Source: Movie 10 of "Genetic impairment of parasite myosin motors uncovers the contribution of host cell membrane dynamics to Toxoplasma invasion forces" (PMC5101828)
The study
The authors film Toxoplasma gondii tachyzoites, the invasive stage of this parasite, meeting cultured mammalian cells. They compare parasites that have the motor protein myosin A with mutants lacking it (ΔMyoA), while fluorescent reporters show the host cell membrane or actin.

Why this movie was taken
It is a long recording of one ΔMyoA tachyzoite and a human U2OS osteosarcoma cell. The host cell transiently expresses PDGFRTM-GFP, a receptor trans-membrane domain fused to GFP that marks the host plasma membrane. It is a single greyscale panel, in which bright is taken to be the GFP signal; no fluorescent label on the parasite is mentioned. Imaging was live, on a spinning-disk confocal microscope. The printed clock, read as h:min:s, runs from 00:00:00 to 06:40:59. The methods give 1 or 2 frames/s for short recordings and 1 frame per 30 s for long ones; the interval(s) used here are not stated, and many frames are repeats. Scale bar 5 µm.

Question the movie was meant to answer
What does the host plasma membrane do around a parasite without myosin A, and what becomes of the parasite and the membrane near it over several hours?

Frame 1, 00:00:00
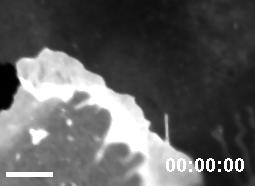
The system is the margin of a living U2OS cell, whose plasma membrane carries PDGFRTM-GFP, and a ΔMyoA tachyzoite expected to meet it. A tachyzoite normally glides and enters with an actin-myosin motor: myosin A, anchored beneath the parasite's own membrane, moves actin coupled to surface adhesins. The parasite is drawn through a tight junction with the host surface, and host membrane folds inward to become the parasitophorous vacuole. Without myosin A this force is weakened, though other work shows that such mutants still enter at low frequency. The recording therefore tests whether host membrane, itself moved by cortical actin, contributes to uptake, and what follows.

At the start the host edge looks spread and probably active. A thin, scalloped sheet resembling a lamellipodium lies outside an intense, saturated band, where membrane is probably ruffled or stacked, since overlapping layers raise the GFP signal. One slender filopodium or retraction fibre projects from the margin. Inward, fingers of membrane separate dimmer bays, and bright spots may be endosomes or other reporter-carrying compartments.

The unlabelled parasite can be recognised only by GFP exclusion or membrane wrapping. The black, micrometre-scale area against the cell's flank could be the tachyzoite or simply uncovered substrate; entry is not yet evident.

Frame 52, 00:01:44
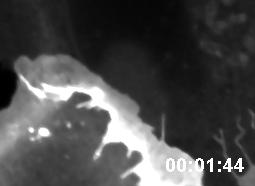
The host margin is remodelling modestly, with no clear sign yet of parasite uptake. The peak on the lamellipodium-like sheet flattens and draws back by roughly half a micrometre, while a small lobe farther along the same edge rounds outward. Such local exchange between protrusion and retraction suggests that actin assembly and rearward flow are nearly balanced. The slender projection keeps about the same length while its base shifts slightly, so it is anchored rather than growing.

The thick, intense band resolves into narrower folds, with a thin strand separating near the flank, and the presumed endosome cluster appears as discrete compartments. Most of this emerges around 00:00:32–00:01:08, as branched processes of a probable neighbouring cell sharpen, so a focal shift is likelier than rapid membrane loss or vesicle fission.

The black area by the flank stays put without gaining a membrane cup, which fits uncovered substrate, though a stationary tachyzoite remains possible.

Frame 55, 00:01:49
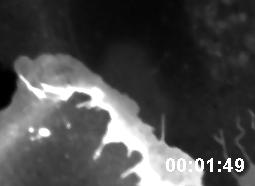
The host cell is essentially holding its shape over these five seconds. The lamellipodium-like sheet keeps its outline apart from slight smoothing of its scallops, and the intense folds and inward fingers stay in place. At typical lamellipodial speeds of a few micrometres per minute, the edge would move only a few tenths of a micrometre in this time, so this stillness does not mean that actin turnover has stopped. The slender projection and the neighbour's branched processes also keep their length and shape, consistent with anchored fibres.

The only hint of faster activity is inside the cell. The larger presumed endosomes stay clustered, while a small spot beside them looks more elongated and a fainter one nearby fades. Small carriers moving along the cytoskeleton or out of the focal plane could explain this, but one interval cannot separate transport from flicker.

No membrane cup or new GFP-excluding pocket marks parasite entry.

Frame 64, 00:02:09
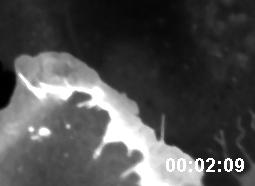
The host margin keeps its architecture, but membrane along its intense fold is probably starting to ruffle. The lamellipodium-like sheet advances very slightly at its crest, and a short spike of PDGFRTM-GFP extends from the fold onto the sheet by 00:02:09, after a hazier patch there at 00:02:05. Local actin polymerisation pushing up a small fold would explain this, although refocusing could contribute.

A brief focal excursion around 00:01:57 shows the cell's depth. The sheet and slender projection fade while the narrow fold stays intense and a large arc inside the cell, probably the nuclear border, comes into view. Sheet and fold therefore lie at different depths, although single planes do not tell which is higher. A smooth, faint lobe beyond the margin, best seen then, could be another protrusion of this cell or part of a neighbour; nothing identifies it as the tachyzoite.

The small spot's elongation, which I linked to possible transport, now looks largely focal, since it returns rounded to the same place. No membrane cup or vacuole is evident.

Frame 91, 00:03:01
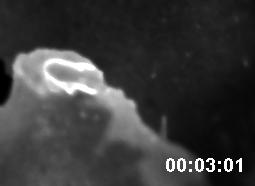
The host cell is now probably wrapping a tachyzoite. PDGFRTM-GFP outlines a deep U around a dim, blunt-ended pocket within the marginal sheet, open toward the free edge. Its sudden appearance at 00:02:13 comes with a change of focus, so wrapping probably began a little earlier at this depth; the spike on the sheet at 00:02:09 may have been one arm out of focus. The nearest comparable plane, at 00:00:56, shows no such outline, which suggests a start within the following minute or so.

From then to 00:03:01 the U lengthens by roughly 60%, from about 3.3 to 5.4 µm. Its closed end drifts by less than half a micrometre while both arms extend toward the free edge at about 3 µm per minute, a rate typical of lamellipodial protrusion; the lower one grows past its own thickened tip after 00:02:41. Membrane therefore seems to advance along a nearly stationary parasite, as expected if host actin drives protrusion around it, rather than the parasite propelling itself inward. A tilted parasite under drifting focus could mimic some of this. Bright puncta near the opening suggest local ruffling. The pocket remains open, so neither a junction nor a sealed vacuole is established.

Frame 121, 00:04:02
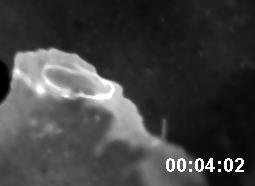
The host membrane has closed around the presumed tachyzoite in this plane. PDGFRTM-GFP in the two arms extends toward the free edge until 00:03:22, then a thick cap joins them by 00:03:30. The opposite end barely moves throughout, which strengthens the case for host protrusion around a stationary parasite, probably driven by actin, over self-propelled entry. The enclosed space is now an elongated oval of roughly tachyzoite proportions.

Closure is quick, but remodelling continues. The upper arm separates into two folds with a small gap between them, as stacked ruffles would. By 00:04:02 the cap has thinned to a narrow rim, and the dim interior reaches farther toward it. Excess folded membrane may be spreading or retracting, although the overall dimming of the rim could partly be focal drift.

The lower rim remains uneven, and a closed outline in one optical section does not prove a sealed compartment. Whether this is a macropinosome-like enclosure or a vacuole formed through a junction remains open.

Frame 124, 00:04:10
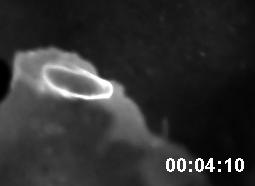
The host membrane appears to surround the tachyzoite as a deep, continuous wrap, and the wrap itself hardly moves in these eight seconds. The main change, complete by 00:04:06, is a shift to a different focal depth: the thin sheet, slender projection and presumed endosomes blur while the PDGFRTM-GFP outline stays sharp. The membrane therefore extends in depth beyond the lamellipodium, as it would around a micrometres-thick parasite. Its interior is darker here, probably because less signal from the sheet contributes and the unlabelled parasite fills the space.

The lower rim, uneven at 00:04:02, is continuous at this depth, so that unevenness probably belongs to folds at the level of the sheet. The free-edge end again looks thick and encloses a small dim gap, so the thinning I attributed partly to spreading membrane was largely a matter of focal plane. This gap could be a leftover pocket between folds where the arms met, or the parasite's narrow tip. Sealing from the medium remains unproven.

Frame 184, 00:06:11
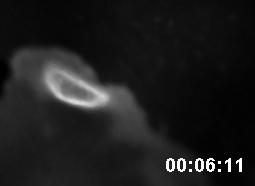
The host cell keeps the presumed tachyzoite wrapped while the enclosure tightens and bends. The small gap at the free-edge end is gone by 00:04:26, leaving one thick cap, which favours a leftover pocket between folds over the parasite's tip. The outer wall then flattens and becomes slightly concave by about 00:05:07, while the wall facing the cell body bows out. This crescent resembles a tachyzoite, whose subpellicular microtubules hold a curved shape, so membrane probably now fits the parasite more closely.

The capped end also swings roughly a micrometre toward the cell body, while the opposite end stays nearly fixed. Neighbouring lamellipodium rounds outward beside the cap, deepening a notch there. Actin protrusion and cortical pulling could reposition a passive parasite this way, although parasite flexing or tilt is possible.

The softer, dimmer outline at 00:06:11 mainly reflects focal change, since the sheet blurs too; it does not show membrane disassembly. Sealing and scission remain unproven.

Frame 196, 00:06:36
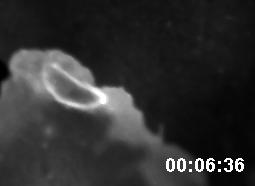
The host cell holds the presumed tachyzoite in a stable wrap over these 25 seconds. The crescent-shaped PDGFRTM-GFP outline keeps its size, curvature and position while focus swings away twice, most at 00:06:19 and again around 00:06:28, and returns toward the lamellipodium by 00:06:36. The reappearing sharp rim supports the earlier view that its softening was not membrane disassembly. Near 00:06:19, the interior hazes most at the blunt end, so the wrap may slope or close over the parasite there.

Reporter stays most concentrated in the cap where the arms met and along the adjoining outer wall, while the blunt end is fainter. This probably marks residual folds or stacked membrane at the closure site rather than selective recruitment of the reporter. The cap still lies at the notch in the host margin, so a connection to the surface or medium remains possible. Neither host nor parasite visibly moves the enclosure inward, and the slight narrowing of the lamellipodial lobes is too close to the focal effect to establish retraction.

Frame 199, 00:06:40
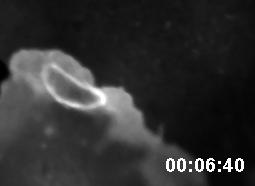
The host cell keeps the presumed tachyzoite wrapped without measurable movement over these four seconds: the PDGFRTM-GFP crescent, the notch beside its cap and the lamellipodial margin all hold their positions. The cap looks slightly thinner and less intense, while the rim at the blunt end appears more even. Faint presumed endosomes sharpen at the same time, so a small focal shift explains this better than membrane spreading or loss of reporter.

The pause says only that the fast phase of protrusion and closure is over; slower cortical remodelling would not show in so short a time. Nothing here indicates that the parasite is pushing or gliding within the wrap, and whether the cap has separated from the surface membrane is still unresolved.

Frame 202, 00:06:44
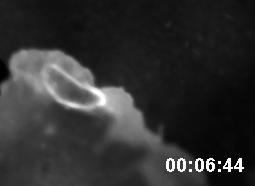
The host cell shows no resolvable change in its wrap over these four seconds. The PDGFRTM-GFP crescent keeps its length, curvature and position at the notch, and the lamellipodial lobes and slender projection hold their outlines. The cap looks slightly thicker again and the blunt end a little hazier. This reverses the small differences seen at 00:06:40, supporting a focal origin for them rather than membrane spreading.

The presumed tachyzoite therefore stays parked at the margin, with no sign of gliding, twisting or inward movement. That fits a passive parasite lacking myosin A, but even an active parasite can pause this long. The cap still merges with the bright sheet beside it, so membrane there may remain continuous with the host surface; overlap between a sealed compartment and the sheet would look the same in one plane.

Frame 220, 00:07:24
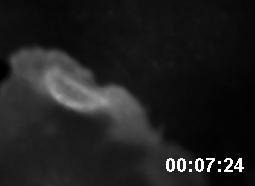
The host cell keeps the presumed tachyzoite wrapped and in place, while the lamellipodium beside the cap continues to remodel. The lobe there loses its angular, scalloped edge and becomes a smooth, rounded front, advancing by probably about half a micrometre along its outer flank. Its position holds when focus partly recovers around 00:07:00–00:07:08, so blur alone is unlikely to explain the advance. Actin-driven protrusion at a typical, modest rate would account for it, showing that the margin stays active after the wrap has closed.

The PDGFRTM-GFP crescent keeps its length, curvature and anchorage at the notch. Its thickened rim, hazy interior and tapered cap at 00:07:24 follow renewed defocus, so they do not show the compartment collapsing. The signal drops abruptly by 00:06:52 across wrap, sheet and cell body together, which points to focus or acquisition rather than selective removal of reporter from the enclosure. The cap still blends into the neighbouring sheet, leaving its separation from the surface unproven.

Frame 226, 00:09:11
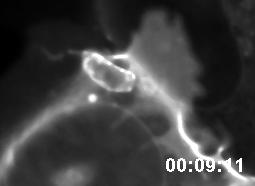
The host cell keeps the presumed tachyzoite wrapped near its margin, now seen deeper in the cell, where the nuclear border comes into view. Across the gap in the recording before 00:09:07 both focus and field change. The broad lobe beside the margin is probably the one glimpsed at this depth around 00:01:57, since it has about the same size and place relative to the margin and nucleus, so it does not mark a newly formed lamellipodium; only its edge has become more serrated, as expected of active protrusion. Likewise, the sheet beyond the blunt end is faint at this depth, so its apparent loss need not be retraction. A thin strand resembling a retraction fibre still runs out from the margin there.

PDGFRTM-GFP now outlines a shorter oval, roughly 6 instead of 7 µm long, perhaps a different section through a tilted enclosure or a relaxation of the crescent. Its outer wall is separated from the bright cell edge by a narrow dim gap, which weakens the case for continuity on that side. The opposite end still meets the strand, so sealing remains unproven.

By 00:09:11 a small ring at the end nearest the lamellipodium carries brighter dots, and patches appear inside the rim, suggesting folded membrane or vesicles; slight focal drift could contribute.

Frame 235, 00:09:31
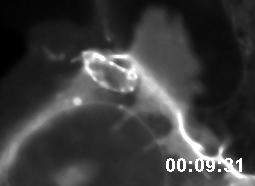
The host cell keeps the presumed tachyzoite wrapped in place while cargo moves beside it. A bright PDGFRTM-GFP spot, probably an endosome or macropinosome, creeps about half a micrometre along the nuclear border toward the lamellipodial end of the wrap, pauses by 00:09:19, then reverses and runs about 1.7 µm the other way by 00:09:23 before slowing. The nearby wrap does not shift, so this is real transport; a pause, a reversal and a run of at least 0.4 µm per second suggest microtubule motors of opposite polarity.

The wrap's outline holds. Bright patches spread across its interior around 00:09:19–00:09:23, as the lamellipodium brightens, then fade as the small ring sharpens at the end nearest the lamellipodium. Focus thus probably passed through folded membrane covering the parasite. The ring persists throughout, perhaps as a vesicle or looped fold at the closure site.

By 00:09:27 the strand at the opposite end appears as a short, angled stub separated from its distal piece. It may have swung or released, but focus could hide a link, so sealing remains unproven.

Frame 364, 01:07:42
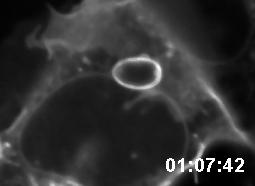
The host cell draws its margin away from the presumed tachyzoite and probably completes internalisation, with the enclosure coming free between 00:29:40 and 00:33:40. From about 00:09:43 the rim breaks into bright beads, as folds or budding vesicles would; by 00:13:39 it is a thin, faint wall with a bright cap at the end facing the lamellipodium. The opposite end, the one enclosed first, meets puncta at the margin until 00:29:40, tapers to a small point by 00:32:40, and rounds off by 00:45:41. Release of a last membrane link would explain the point, though sealing is inferred from single planes.

Much of the inward placement comes from the host: the margin spreads several micrometres beyond the enclosure and the nuclear border moves up to it. The compartment itself shifts only about 2 µm and rocks by roughly 30° and back, so parasite propulsion need not be invoked.

Once free, the oval is about 5 by 3 µm and holds that size. Its cap stays brightest, but the rest of the rim roughly doubles in PDGFRTM-GFP signal by 01:07:42, probably as folded membrane spreads or vesicles add reporter; focus may contribute, although the nuclear border stays sharp. Retained reporter does not separate a macropinosome from a parasitophorous vacuole, because a PDGFRTM reporter also lines the vacuole in the same study's companion recording, whose parasite is reported to develop further. Viability cannot be judged.

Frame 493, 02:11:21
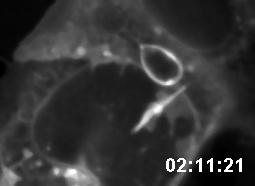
The host cell keeps the presumed tachyzoite in an intact compartment while a vesicle docks on it and leaves. A PDGFRTM-GFP vesicle about 1 µm across sits on the wall from about 01:08:42, is out of view near 01:25, and is attached again, now with a ring-like outline, from about 01:27:18; these could be two vesicles. It ends up at the pole away from the nucleus and detaches between 01:38:19 and 01:39:19. The wall there is drawn to a point as it leaves, and by 02:11:21 the oval is a teardrop tapering at this pole. Budding, or a tether pulled out by a departing docked vesicle, fits this timing better than the parasite's tapered apex coming to fill the wall, though a later host tether may sustain the point.

The long axis turns by roughly 50° overall, about half of it around the detachment. Cytoskeletal forces or nuclear movement could rotate a passive parasite; parasite movement is not excluded. The section stays close to 5 by 3 µm, and the reporter-rich rim keeps brighter patches on its outer wall and near the nucleus, probably leftover folds.

Beside it, a faint fold over the nucleus becomes a dense band between 01:13:42 and 01:28:18, later thinning and straightening. This is probably host membrane folded into a nuclear groove, with no established link to the parasite. No daughter parasites can be distinguished, and viability remains unknown.

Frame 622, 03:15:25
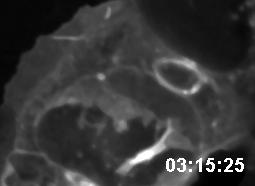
The host cell keeps the presumed tachyzoite in an intact compartment while membrane tubules or folds form against it. The teardrop point is gone by 02:22:21, so it was probably a transient host tether rather than the parasite's fixed apex. At the opposite end, a PDGFRTM-GFP spur appears by 02:33:22, lies apart as a short strand at 02:54:23, then meets the wall again by 03:05:24. Docking, tubulation or a nearby surface fold would all fit; fusion is not shown.

The compartment neither swells nor visibly divides, and by 03:15:25 is slightly flatter. Its rim turns softer and dimmer, probably through focus, although gradual reporter loss is possible.

Host remodelling dominates: a broad lamellipodium spreads beyond the nucleus, and a fringed membrane sheet advances across it. The dense nuclear fold branches, thickens, then moves away from the compartment, which further argues against a link between them. Viability remains unknown, since the first parasite division usually takes longer than this.

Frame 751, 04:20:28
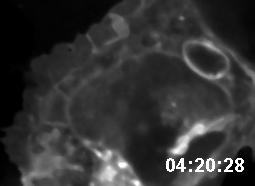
The host cell carries the presumed tachyzoite along in a stable, intact compartment beside the nucleus. Both shift together and keep nearly the same spacing, so transport with the host cell, or movement of the whole field, explains the displacement better than parasite motility. The compartment keeps its size and proportions, a little over 5 by 3 µm, so it neither swells with fluid nor shrinks further onto the parasite. Its rim sharpens from 03:48:27 and stays rich in PDGFRTM-GFP, so its earlier softening was focal rather than reporter loss. The spur at its outer end has gone, while a membrane line, probably the cell edge, runs separately alongside, favouring a nearby fold over a tubule.

The fringed sheet over the nucleus breaks into a lacy patch and nearly disappears as the nuclear border clears. Its apparent advance may thus have been partly a changing section through surface membrane, although ruffle collapse is possible. The lamellipodium stays active, its fairly straight margin becoming scalloped with a folded flap by 04:20:28.

No division or collapse is visible; viability remains unknown.

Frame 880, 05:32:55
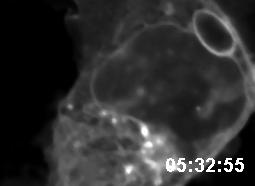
The host cell keeps the presumed tachyzoite in an intact compartment, now wedged between a dented nucleus and the cell edge. The compartment rocks, lying flatter until about 04:59:53 and then turning by roughly 20° to line up with the edge by 05:32:55. The nucleus and edge reshape over the same period, so a passive parasite could be turned by squeezing between them; parasite movement is not excluded.

The PDGFRTM-GFP rim looks patchy until 04:32:48 but nearly uniform from 04:33:51. That abrupt change coincides with a refocus, which brings the nuclear border and vesicles into view, so it reflects a different section through the wall rather than folds merging. A small spot at its outer end until about 05:09 may be a docked vesicle or the end of a nearby fold, so contact between the compartment and other host membranes remains possible.

The host margin draws in on the lamellipodial side by about 2 µm, continuing after the refocus and beyond what focus alone explains. Juxtanuclear vesicles, probably endosomal or Golgi, regroup against the nucleus, whose border bends inward there and opposite. No swelling, collapse or division is visible; viability remains unknown.

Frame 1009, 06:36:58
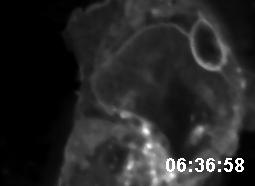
The host cell still holds the presumed tachyzoite in an intact compartment, which turns roughly another 20° and shifts slightly along the nucleus. Most of the turn comes by 06:04:56 as the adjoining cell edge reshapes, so squeezing between nucleus and cortex could again explain it without parasite motility.

The compartment's size barely changes, but its end away from the nucleus becomes pointed by 06:36:58, perhaps through a membrane tether. Its outer wall carries a bright, thickened patch by about 05:42:55, where the compartment presses against the cell edge. Overlap with surface membrane is the likeliest cause; docked vesicles or folds in the wall itself could contribute.

Over the nucleus, a PDGFRTM-GFP fold broadens, then thins to a strand by 06:25:58. Its link to the edge disappears by 06:36:58, leaving a short rod, as if a surface fold in a nuclear groove had retracted, although section could contribute. No division or collapse is visible, which still does not settle parasite viability.

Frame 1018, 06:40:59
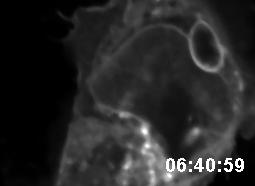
The host cell ends the recording with the presumed tachyzoite still in an intact compartment beside the nucleus, while its own margin keeps remodelling. Over these four minutes the compartment barely moves or turns. Its pointed end becomes blunter, and the thick patch on its outer wall narrows to a small shoulder where the cell-edge membrane meets it, so overlap with surface membrane probably explains much of that patch.

Beyond the nucleus, the bulging margin draws in and smooths. On the lamellipodial side, a thin process juts from a corner by about 06:38:59–06:39:59 and is longer by 06:40:59, either a filopodium or a retraction fibre exposed as the edge withdraws. A faint strand again joins the rod over the nucleus to the cell edge, so this fold had probably slipped from the plane rather than fully retracted.

The earlier protrusion and closure support wrapping by host ruffles. The PDGFRTM-GFP-rich rim shows that the compartment is lined with plasma-membrane material, but does not tell a macropinosome from a parasitophorous vacuole made the same way. More than six hours later no division or collapse is visible, but parasite viability and compartment maturation remain untested.

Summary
A U2OS cell surrounds a presumed ΔMyoA tachyzoite, unlabelled and inferred from the wrapped space, at an active, PDGFRTM-GFP-marked margin. Normally, parasite myosin A helps drive entry through a junction. Here, host membrane does most of the visible moving. Two arms extend at about 3 µm per minute along a nearly stationary pocket from 00:02:13 to 00:03:22, and a cap joins them by 00:03:30, probably powered by host actin, which was not imaged. The closed outline bends into a crescent by about 00:05:07 and stays beside the lamellipodium through the fast recording.

The wrap's rim is beaded around 00:10, then thin with a bright cap. One end meets puncta at the margin until 00:29:40, and the compartment lies free as a continuous oval by 00:33:40, beside the nucleus by 01:07:42. Spreading of the host margin and nuclear movement explain much of this placement. A vesicle leaves the wall at about 01:39, where a point then forms, giving a teardrop at 02:11:21. The compartment rounds again and later turns between nucleus and cell edge. It is still intact and reporter-rich at 06:40:59, without visible division or collapse.

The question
The movie answers partly. The membrane response is fairly clear: PDGFRTM-GFP membrane forms an open U (00:02:13–00:03:22), closes (00:03:26–00:04:02), fits more closely (to 00:06:44), detaches from the margin (00:29:40–00:33:40), and persists around an internal-looking compartment (to 06:40:59). This supports wrapping by host ruffles. Companion recordings agree: transmitted light in one shows a ΔMyoA tachyzoite occupying a similar U, whereas parasites that keep myosin A squeeze into a vacuole in roughly half a minute.

The start of wrapping was missed because the focal plane changed, and part of the time before 00:09:07 was not recorded. Single planes do not prove sealing, and no junction marker is shown, so this movie cannot separate a macropinosome from a parasitophorous vacuole built from ruffles. The presumed parasite's compartment neither divides nor collapses over several hours, but whether the parasite is alive, arrested or dying cannot be told.

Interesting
1. The rim keeps PDGFRTM-GFP for over six hours, and its signal roughly doubles between about 00:27 and 01:07. Ordinary macropinosomes usually recycle membrane or mature sooner, so recycling or lysosomal fusion may be limited, or reporter may be resupplied by vesicles. Persistence is clear; the rise could partly be focal. FRAP, RON4 and parasitophorous-vacuole markers, LAMP1 and a pH sensor would separate these possibilities.

2. The outlined section shortens early, from roughly 7 µm at 00:04:02 to 6 µm at 00:09:07 and 5 µm by 00:33:40, then stays near 5 by 3 µm for six hours, assuming constant magnification. Excess membrane or fluid may be lost until the wall fits the parasite, whose fixed size then sets the dimensions; a change of section or tilt could explain part of the early drop. Confidence in the late constancy is good, in the early loss low to moderate. Z-stacks with a labelled parasite and fluid-phase dextran would test this.

3. The compartment turns by about 40° while wedged between a dented nucleus and the reshaping cell edge (04:59:53–06:04:56). Host mechanics may orient a passive parasite and deform the nucleus. The association is visible, but causation is uncertain. Inhibiting host myosin II or disrupting nucleus–cytoskeleton links, compared with similarly sized inert beads, would help.

